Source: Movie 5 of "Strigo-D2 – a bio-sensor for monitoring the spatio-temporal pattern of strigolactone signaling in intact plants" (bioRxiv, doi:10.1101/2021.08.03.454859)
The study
The authors build a fluorescent sensor for signaling by strigolactones, a class of plant hormones, and test it in living Arabidopsis seedlings. The sensor, Strigo-D2, is the D2 domain of SMXL6, a protein targeted for breakdown by strigolactone signaling, fused to mVenus. Nuclear mCherry, driven by the same broadly active 35S promoter from the same transgene, is the reference. A lower mVenus/mCherry ratio is read as more strigolactone signaling.

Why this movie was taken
It is part of the tests of sensor response in different tissues. A root of a four-day-old Strigo-D2 seedling is filmed by confocal microscopy after adding the strigolactone (+)-5-deoxystrigol (0.5 µM in the matching figure; not stated in the movie caption). Green: mVenus. Magenta: mCherry. Grey: brightfield. Single panel. Seedlings were held under a fabric mesh in liquid medium. The methods describe maximum projections of z-stacks. The printed clock, time after treatment, runs from 0 to 87.5 min over 36 frames, about 2.5 min apart. Scale bar 50 µm.

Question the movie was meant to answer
Does the sensor signal change along the root tip after the hormone is added, and if so, where and when?

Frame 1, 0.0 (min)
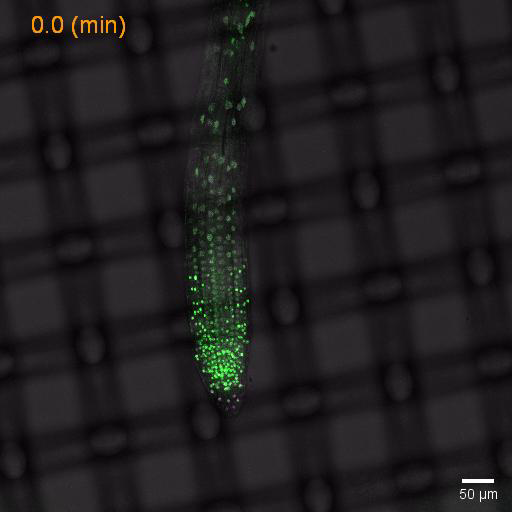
The root tip is at its starting point, with the sensor largely intact: mVenus fills the small, tightly packed nuclei of the meristem and the cap cells around it. Behind them, the nuclei of elongating cells are more widely spaced and dimmer, as expected where cells expand and vacuoles enlarge, though expression and optical depth also affect brightness.

From other work, strigolactone binds the receptor D14, a hydrolase that changes shape and recruits the F-box protein MAX2. The SCF-MAX2 ligase then tags SMXL6-type repressors for proteasomal breakdown, releasing the genes they restrain. Strigo-D2 carries only the SMXL6 D2 domain, so it should report this degradation step, while mCherry should persist. Added 5-deoxystrigol must enter the cells and find D14 and MAX2 there, so the movie tests which root zones can respond and how fast.

At 0 min, many meristem nuclei are dominated by mVenus and others show both reporters, so the ratio already differs between cells. A few nuclei at the extreme tip of the cap show relatively more mCherry. Those cells may have higher endogenous signaling, but older cap cells could also make or keep less mVenus for unrelated reasons. A hormone response should lower mVenus while mCherry holds steady.

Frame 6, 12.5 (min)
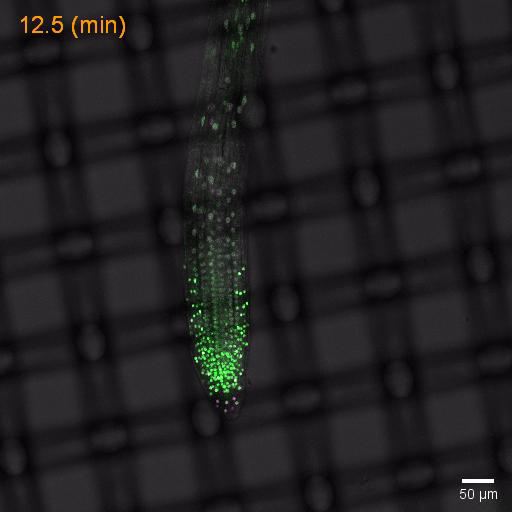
The cells of the upper meristem and the adjoining elongation zone seem to be starting to lose the sensor, while those nearest the tip keep it. Over 12.5 min, the larger nuclei behind the dense tip cluster shift gradually from mVenus-dominated to a more even mix with mCherry. The fact that mCherry stays visible argues against simple loss of focus and fits selective breakdown of the D2 fusion.

The tip meristem and the bright outer nuclei beside it, probably lateral root cap or epidermis, remain strongly mVenus-positive. That makes uniform bleaching a less likely cause, although very bright nuclei could hide a small loss. The hormone reaches the root from the surrounding medium, so distance from its source is unlikely to explain the difference. The responding cells may instead have more D14 or MAX2, or a smaller sensor pool to clear; the movie cannot separate these. The extreme cap nuclei were already mCherry-rich, so they give little evidence of a new response.

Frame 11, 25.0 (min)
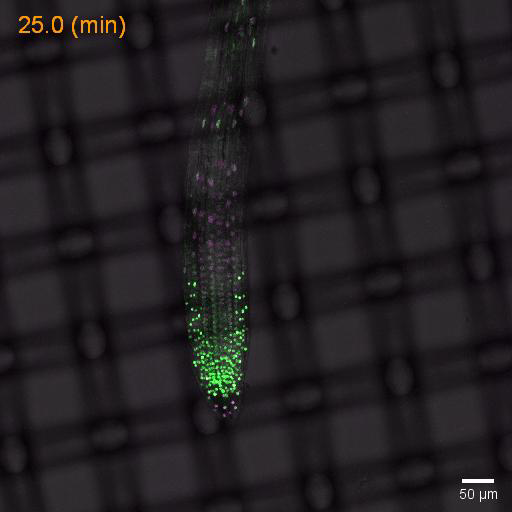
The cells of the upper meristem and elongation zone are now clearly losing the sensor. Their nuclei pass from an even mix of reporters to mCherry-dominated, first in scattered cells around 17.5 to 20 min, then in most of this zone by 25 min. The loss also reaches down into the inner meristem files, where mVenus fades. The mCherry background hardly rises by 25 min, so it cannot explain a shift confined to certain cells.

35S probably keeps supplying new D2-mVenus, so a falling ratio fits D14- and MAX2-dependent breakdown outpacing synthesis, although nothing here reports D14 or MAX2 directly. Dense tip cells, which probably make more sensor, remain mVenus-dominated with only a slight dip at the end of the interval, as do the bright outer nuclei.

Shootward, some elongated nuclei keep mVenus while close neighbours turn mCherry-dominated. Neighbours share nearly the same hormone supply, so this patchiness points to differences in uptake, signaling capacity or sensor production between cells, perhaps between tissue layers that overlap in the image.

The root also begins to elongate: the visible part lengthens by about 6 µm, after only about 1 µm in the first 12.5 min.

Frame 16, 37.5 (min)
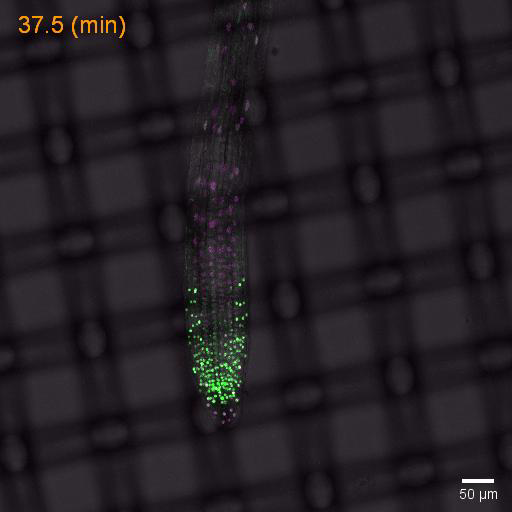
The slower shootward cells now lose their sensor too, so the patchiness seen at 25 min mostly reflected timing rather than inability to respond. Elongated nuclei that still held mVenus lose it gradually, and by 37.5 min most are mCherry-dominated, with only a few pale ones left. These cells probably took up hormone later, had less D14 or MAX2, or started with more sensor.

In the elongation zone and upper meristem, mCherry nuclei now stand out in orderly files. Persisting mCherry with little mVenus fits a low steady state in which new sensor is destroyed soon after it is made. Part of the apparent mCherry gain is unmasking and a small rise in the mCherry background.

Rootward, the loss is substantial in the inner files above the dense cluster, where the excess of mVenus over mCherry falls by about half. The tip core stays mVenus-dominated but has begun to respond, losing about a sixth of its mVenus excess. Some outer flank nuclei low in the meristem also dim, while the uppermost stay bright.

The visible root lengthens by about 7 to 8 µm while the tip advances about 11 µm relative to the slowly drifting mesh, so the hormone has not obviously stopped elongation.

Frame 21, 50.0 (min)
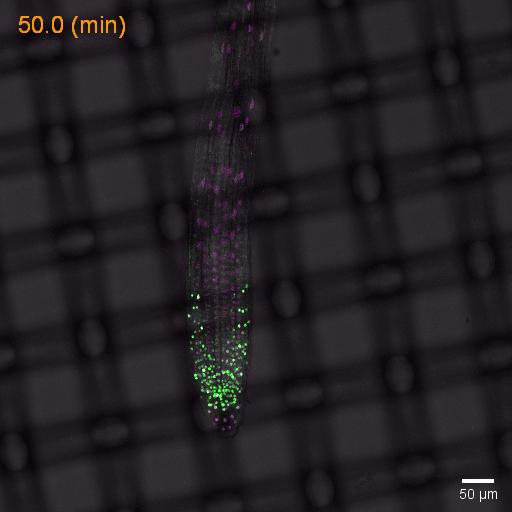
Sensor loss now takes hold through the meristem, later than in the elongation zone but not weakly. In the inner files above the dense cluster, nuclei turn pale or mCherry-tinged as the excess of mVenus falls to near zero or by about half, depending on distance from the tip. The tip core still holds the most mVenus, yet loses close to 30% of its excess while mCherry holds roughly steady, as selective loss of the D2 fusion would do. The few cap nuclei at the extreme tip also become more purely mCherry.

The bright outer nuclei split. Several flank nuclei lower in the meristem lose most of their mVenus, whereas the uppermost, probably lateral root cap, stay about as bright. The same scans reach both groups, so uniform bleaching is a poor explanation, although the brightest nuclei sit near the display ceiling and could hide a small loss. A mock-treated root would still be needed to exclude some bleaching.

Elongation-zone nuclei remain mCherry-dominated, with no visible sensor recovery, so signaling appears sustained there. The tip moves only about 4 to 5 µm away from nuclei in the middle of that zone; the visible root as a whole lengthens by about 8 µm, consistent with continued elongation.

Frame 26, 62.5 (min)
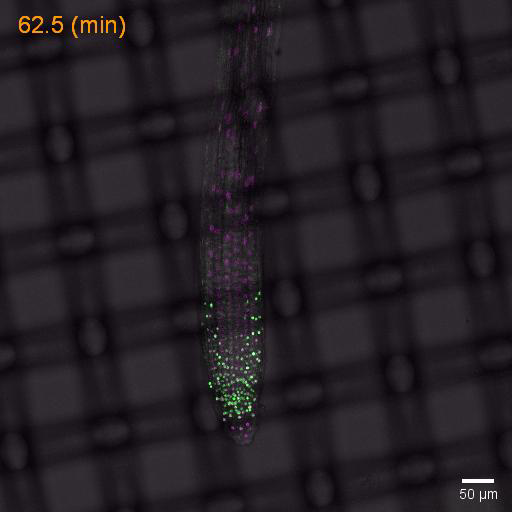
The tip core is now losing its sensor at its fastest rate so far, not merely drifting. The excess of mVenus over mCherry falls by about 40% over this interval while the core's mCherry holds, and only a minority of nuclei remain strongly mVenus-dominated. Breakdown must therefore clearly exceed 35S-driven synthesis here, if bleaching is minor. The extreme cap nuclei also lose residual mVenus and look almost purely mCherry.

At about 57.5 to 60 min the root swings sideways, about 19 µm over the interval, and the imaged layer changes. The cap outline sharpens, and rows of small nuclei begin to cross the meristem where the inner files had been seen, probably epidermis or lateral root cap lying nearer the surface. Their mixed reporters therefore describe a different tissue layer and cannot be compared directly with the earlier inner nuclei. The core's decline runs smoothly through the swing, so the layer change is not its main cause.

The uppermost outer nuclei still hold strong mVenus, whereas several lower on the flanks have lost it. Elongation-zone nuclei stay mCherry-dominated. The visible root lengthens by about 10 µm, so growth continues.

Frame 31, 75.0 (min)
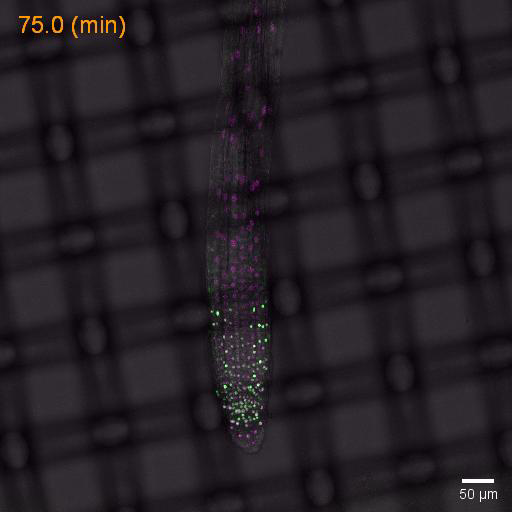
The cells of the tip core continue the sensor loss already under way and now approach balance between the reporters. Over this interval most of their nuclei pass from a mVenus-leaning to a pale, even mix, as the remaining mVenus excess falls by more than half while mCherry changes little. Loss of focus alone should weaken both reporters, so the shift fits sensor breakdown in cells that 35S keeps resupplying. Some bleaching cannot be excluded.

Small nuclei in regular rows now cover the meristem above the core. They probably belong to epidermis or lateral root cap brought into view as the root turned, so their mixed signal shows the state of an outer layer rather than a new change in the inner files.

The uppermost outer nuclei keep strong mVenus, and one or two neighbours beside them brighten in both reporters, which the changing layer explains better than new sensor synthesis. These nuclei sit about 200 µm behind the tip, just where the tissue starts to lengthen, as expected for the last lateral root cap cells, which in other work reach the edge of the meristem and die there (PMC11556792).

These outer nuclei travel with the tip, about 11 µm, while nuclei farther shootward move less. This places growth in the elongation zone, whose cells lengthen while their sensor stays low.

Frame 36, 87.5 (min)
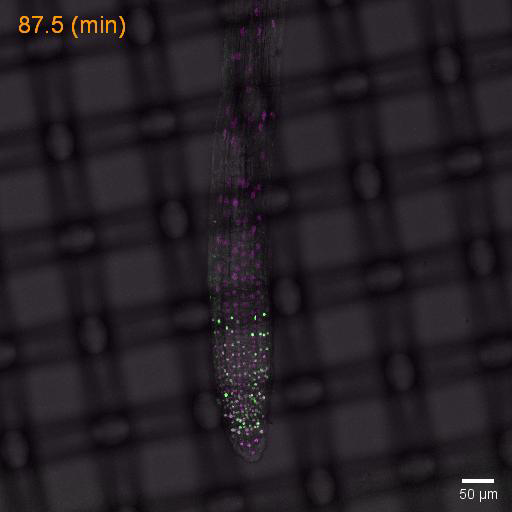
The meristem keeps clearing the sensor to the end of the movie, but more slowly now that little is left. Most nuclei of the tip core lean toward mCherry, while roughly one in seven, including a small group just above the cap, still leans to mVenus. Those cells, near the stem cell region, may have little D14 or MAX2, resupply the sensor quickly, or simply have had the most to clear. The extreme cap nuclei stay mCherry-dominated.

The uppermost outer nuclei keep strong mVenus, although not all of them equally, and a few neighbours in the same ring look brighter. The imaged layer is still shifting toward the root surface, so these are probably more cells of the same outer layer coming into view rather than cells regaining sensor.

Elongation-zone nuclei remain mCherry-dominated with no visible recovery, so signaling appears sustained. The visible root lengthens by another 10 µm. Overall, the sensor falls first in the elongation zone and upper meristem, by about 25 min, then steadily in the tip core from about 25 min onward until the two reporters are near balance. That early, zone-specific loss is the firmer evidence for a strigolactone response; the later core loss fits it too, but without a mock-treated root some bleaching remains possible.

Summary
Strigolactone binding to D14 recruits MAX2, whose ligase marks SMXL6-type repressors for destruction. Here the D2-mVenus fusion reports that step, while nuclear mCherry should persist. At 0 min, mVenus dominates most meristem nuclei, but a few nuclei at the cap's extreme tip are already mCherry-rich. By 12.5 min, cells of the upper meristem and elongation zone begin losing mVenus. By 25 min most of this zone is mCherry-dominated, and slower shootward cells follow by about 37.5 min. These nuclei then show no recovery, which fits sustained breakdown outpacing 35S-driven synthesis.

The inner meristem files lose about half or more of their mVenus excess between 25 and 37.5 min. The tip core starts at about 25 min, falls most steeply from 37.5 to 75 min while its mCherry holds, and ends near balance between the reporters. At about 60 min the root swings sideways and an outer cell layer comes into view over the meristem, so nuclei there cannot be followed simply from early to late. A few core nuclei just above the cap and the uppermost outer nuclei, probably lateral root cap, keep mVenus. The delay at the tip probably reflects a larger sensor pool, faster production, or less D14 or MAX2. The visible root lengthens by about 50 µm.

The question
Yes, the sensor signal changes along the root tip, first in the elongation zone and upper meristem. The ratio falls visibly there between 12.5 and 25 min and stays low; compare 0 and 25 min. Shootward nuclei follow by 37.5 to 50 min. The tip core responds later but strongly, as 25, 50, 62.5 and 87.5 min show.

The movie answers where and when clearly, but only partly shows that strigolactone is the cause. It follows one root without a mock treatment. Persisting mCherry, the zone-specific timing, and uppermost outer nuclei that stay bright through the same scans all argue against bleaching as the main cause. Another root-tip movie of the study, scanned only every 10 min, shows the same order and an even fuller loss in the tip core, although its treatment and laser settings are not known here.

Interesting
First, uppermost outer nuclei keep strong mVenus to 87.5 min, about 200 µm behind the tip where elongation begins. A similar ring keeps mVenus in the other root-tip movie, so the retention is fairly sure. They are probably the last lateral root cap cells, which in other work die at the meristem edge (PMC11556792). They may lack D14 or MAX2 or have weak proteasome activity before death; that is a guess. Lower flank nuclei do respond. Layer markers, ratios from single optical planes and D14 expressed in the cap would test it.

Second, nuclei at the cap's extreme tip are mCherry-rich at 0 min and become more so by about 60 min. The start could be endogenous signaling or low sensor stability or synthesis in old cap cells; the later shift suggests that they can still respond. Imaging untreated *d14*, *max2* and biosynthesis mutants, and a degradation-resistant D2, would separate these.

Third, the root hardly lengthens in the first 12.5 min, then by about 6 to 10 µm in each later interval, mostly 200 to 430 µm behind the tip, where the sensor is low. Strong signaling therefore does not stop growth within 90 min. The early slowness is probably recovery from handling rather than a hormone effect. Tracking cell lengths in mock-treated and hormone-treated roots, including *d14*, would test this.

